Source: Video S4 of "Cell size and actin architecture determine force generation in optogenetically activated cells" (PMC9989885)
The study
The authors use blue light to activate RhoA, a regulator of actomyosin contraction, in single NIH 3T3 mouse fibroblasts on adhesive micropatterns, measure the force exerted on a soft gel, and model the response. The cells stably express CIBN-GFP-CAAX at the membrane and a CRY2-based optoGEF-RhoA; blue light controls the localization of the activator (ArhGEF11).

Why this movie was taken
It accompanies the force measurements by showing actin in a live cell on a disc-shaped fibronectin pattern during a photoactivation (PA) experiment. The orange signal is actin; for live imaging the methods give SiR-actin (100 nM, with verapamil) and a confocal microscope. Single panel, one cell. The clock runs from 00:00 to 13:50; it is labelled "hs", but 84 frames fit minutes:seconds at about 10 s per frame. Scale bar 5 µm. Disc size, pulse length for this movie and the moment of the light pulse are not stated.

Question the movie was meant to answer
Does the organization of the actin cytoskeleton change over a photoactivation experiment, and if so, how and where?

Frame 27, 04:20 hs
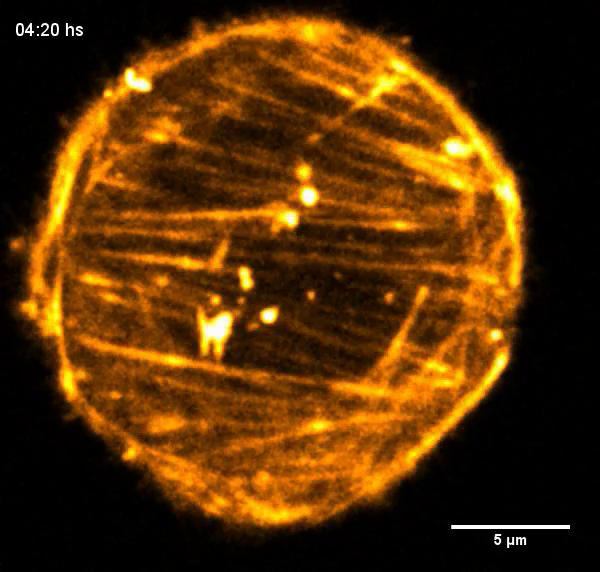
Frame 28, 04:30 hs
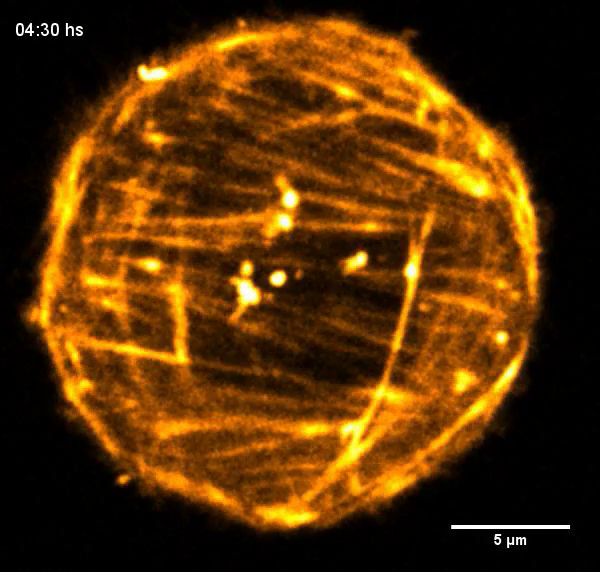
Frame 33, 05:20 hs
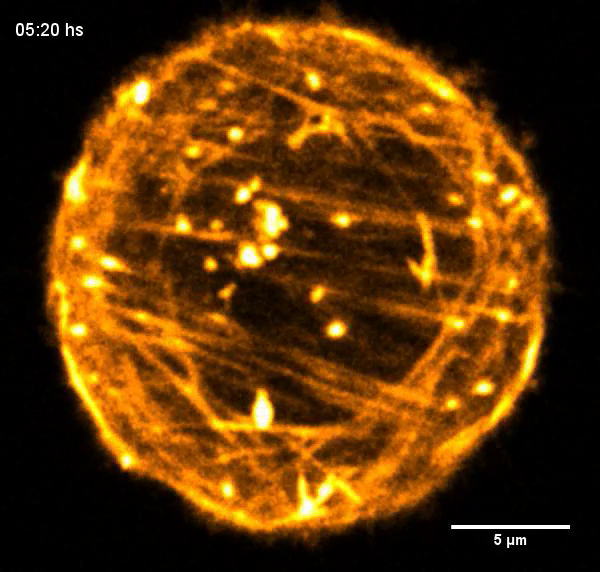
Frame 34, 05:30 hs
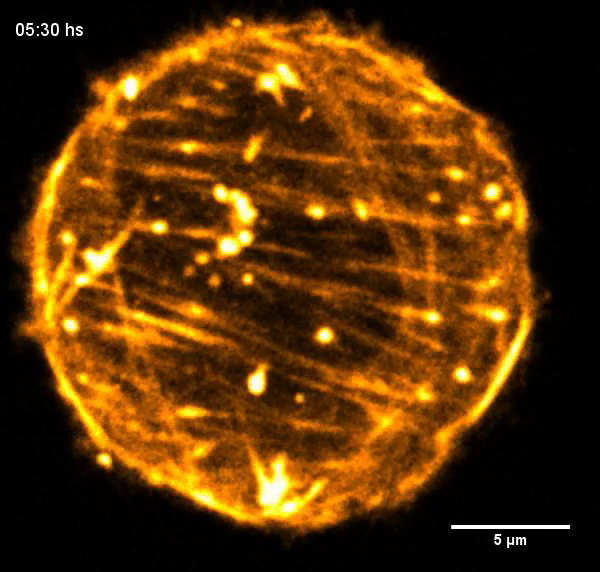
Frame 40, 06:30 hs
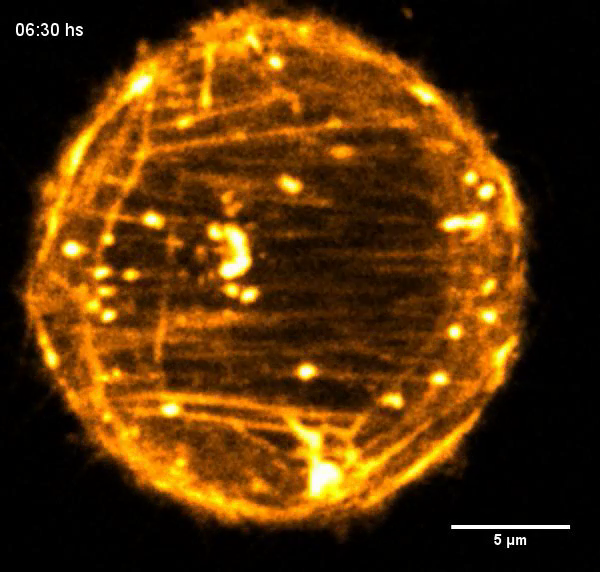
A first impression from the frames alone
A second family of dense actin bodies seems to form from the transverse fibers themselves. Seen: at 04:30-04:40 short stretches of the transverse fibers on one flank swell into bright spindles. At 05:00-05:20 round bodies become numerous on both flanks within a few frames. At 05:50 several are comet-shaped, with a tail along a fiber, and by 06:10-06:30 most are round. The notes mainly derive bodies from collapsed steep bundles, but these seem to arise within or at the ends of the main array. Inference: a fiber segment may lose tension or crosslinking and condense into a spindle, then a bead. Purified actin with crosslinkers can form spindle-shaped condensates, so this could be a cellular counterpart. SiR-actin, a jasplakinolide derivative, could also drive it. Single beads cannot be traced securely at this interval.

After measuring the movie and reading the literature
Actin beads form on stress fibers, perhaps dye-induced
In one live fibroblast stained with a far-red actin dye, dense actin beads appear on the main stress fibers, often as stretched swellings first, and this resembles actin clumping that the same dye is reported to cause in other cells, although no dye-free control exists.

What failed or could not be run comes first. No dye-free, unlit or myosin-marked cell exists in this set, so cause is untested. The comet-to-round sequence is not established as a population trend: inward tails exceed matched flank positions in 6 of 8 frames both early and late, and the two periods do not differ (p 0.16). The only other actin movie, on the hazard pattern, does not repeat fiber-born beads (0 of 1): it gains a few late puncta, but these lie no closer to lines than random points (p 0.59), in a noisy recording.

What is seen, in one cell, is still clear. Dense actin bodies appear on both flanks of the disc-shaped fibroblast. Bright round flank bodies go from 0-4 per frame up to frame 31 to 13 at frames 39-40, with nearly flat mean brightness. Bright elongated bodies are steep before frame 26 and mostly transverse afterwards, so a second family tied to the transverse array is fair. By eye, spindles at frames 28-29 and comets at 36-37 give way to mostly round dots. Of six beads followed by hand, five were clearly elongated along the fibers in their first frames and three ended round; they were chosen, not sampled.

The likeliest cause, at about 60% and by inference, is the probe. The cells were kept overnight in 100 nM SiR-actin with verapamil. The nearest paper opened, PMC12684325, reports bright accumulation along fibers and F-actin aggregates from SiR-actin at 0.1 uM and above, and aggregation when verapamil is added. What is left as new is a time course of such bodies on transverse fibers in one 3T3 cell.

Timing is uncertain. Neighbouring frames correlate only 0.22-0.58, far below a simulated noise ceiling of 0.97 or more, and whole bundles come and go. That is hard to reconcile with 10 s spacing, and the 'hs' clock of the force movie counts true hours, so hours:minutes is plausible, though focus shifts could contribute. If the clock is minutes:seconds, the rise falls near the 290 s pulse of the force plots, and RhoA-driven collapse gains weight.

All four figures and the supplements were checked; none reports beads. The practical message is a caution about the probe. The deciding test is the same line with LifeAct, without SiR-actin, with and without light.

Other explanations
1. Myosin-driven collapse of slack or detached fibers after RhoA activation (about 17%). For: elongation along fibers; if the clock is min:s, the rise after about 5:00 falls near the pulse at about 290-300 s in the force plots. Against: pulse time here is not stated, bodies of the first family begin by about 3:00, bodies outlast the 6-8 min force relaxation only if the clock is slow, and the time scale is doubtful. Missing test: myosin marker and an unlit cell.
2. Phototoxic or general stress response (about 12%). For: gradual onset in both actin movies. Against: nothing specific; the cell stays spread with a transverse array to the last frame. Missing test: lower exposure.
3. Bodies arrive from the rim, another height or vesicles and only land on fibers (about 10%). For: incomplete linking, one confocal plane, hazard puncta not on lines, and SiR-actin-positive vesicles in other cells (PMC7693753). Against: early elongation along fibers.
4. Detection or display artefact (about 1%). Against: flat mean intensity and zero early counts.
Liquid-like spindle condensates are a shape description that these data cannot separate from the others.

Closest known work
PMC12684325 (opened, passages), the nearest: SiR-actin causes uneven bright accumulation along fibers and F-actin aggregates at 0.1-10 uM over 6 h; verapamil with SiR-actin gives intracellular aggregation. Same dye, dose range and drug, similar end state. Differs: HeLa and U-2 OS, no RhoA optogenetics or micropattern, no spindle-to-bead sequence in the passages read. Left as new: a time course, in one 3T3 cell, of bodies appearing on transverse fibers.
PMC6611809 (opened, passages): the related stabilizer miuraenamide A gives actin clusters and perinuclear aggregates in fixed endothelial cells.
PMC7693753 (opened, passages): SiR-actin puncta increase as stress fibers disassemble under Rho kinase inhibition; described as vesicles.
PMC5477492 (abstract only): optogenetic RhoA and stress fiber mechanics.
PMC5708734 (abstract only): small cortical actin clusters, not stated to derive from stress fibers.

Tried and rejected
Automatic backward tracking: too few links. A median-background blob count was dominated by fiber fragments. Pooled tail test replaced by the frame-level test, which weakened the comet-to-bead claim. Transfer of tail material into the bead: not shown, since random flank positions also dim (128 at frame 37 to 46 at frame 39). Bead intensity gain: unreliable with clipped display values. Hazard frame correlation as timing evidence: rejected as noise-limited. Hazard puncta on fibers: not supported (p 0.59).

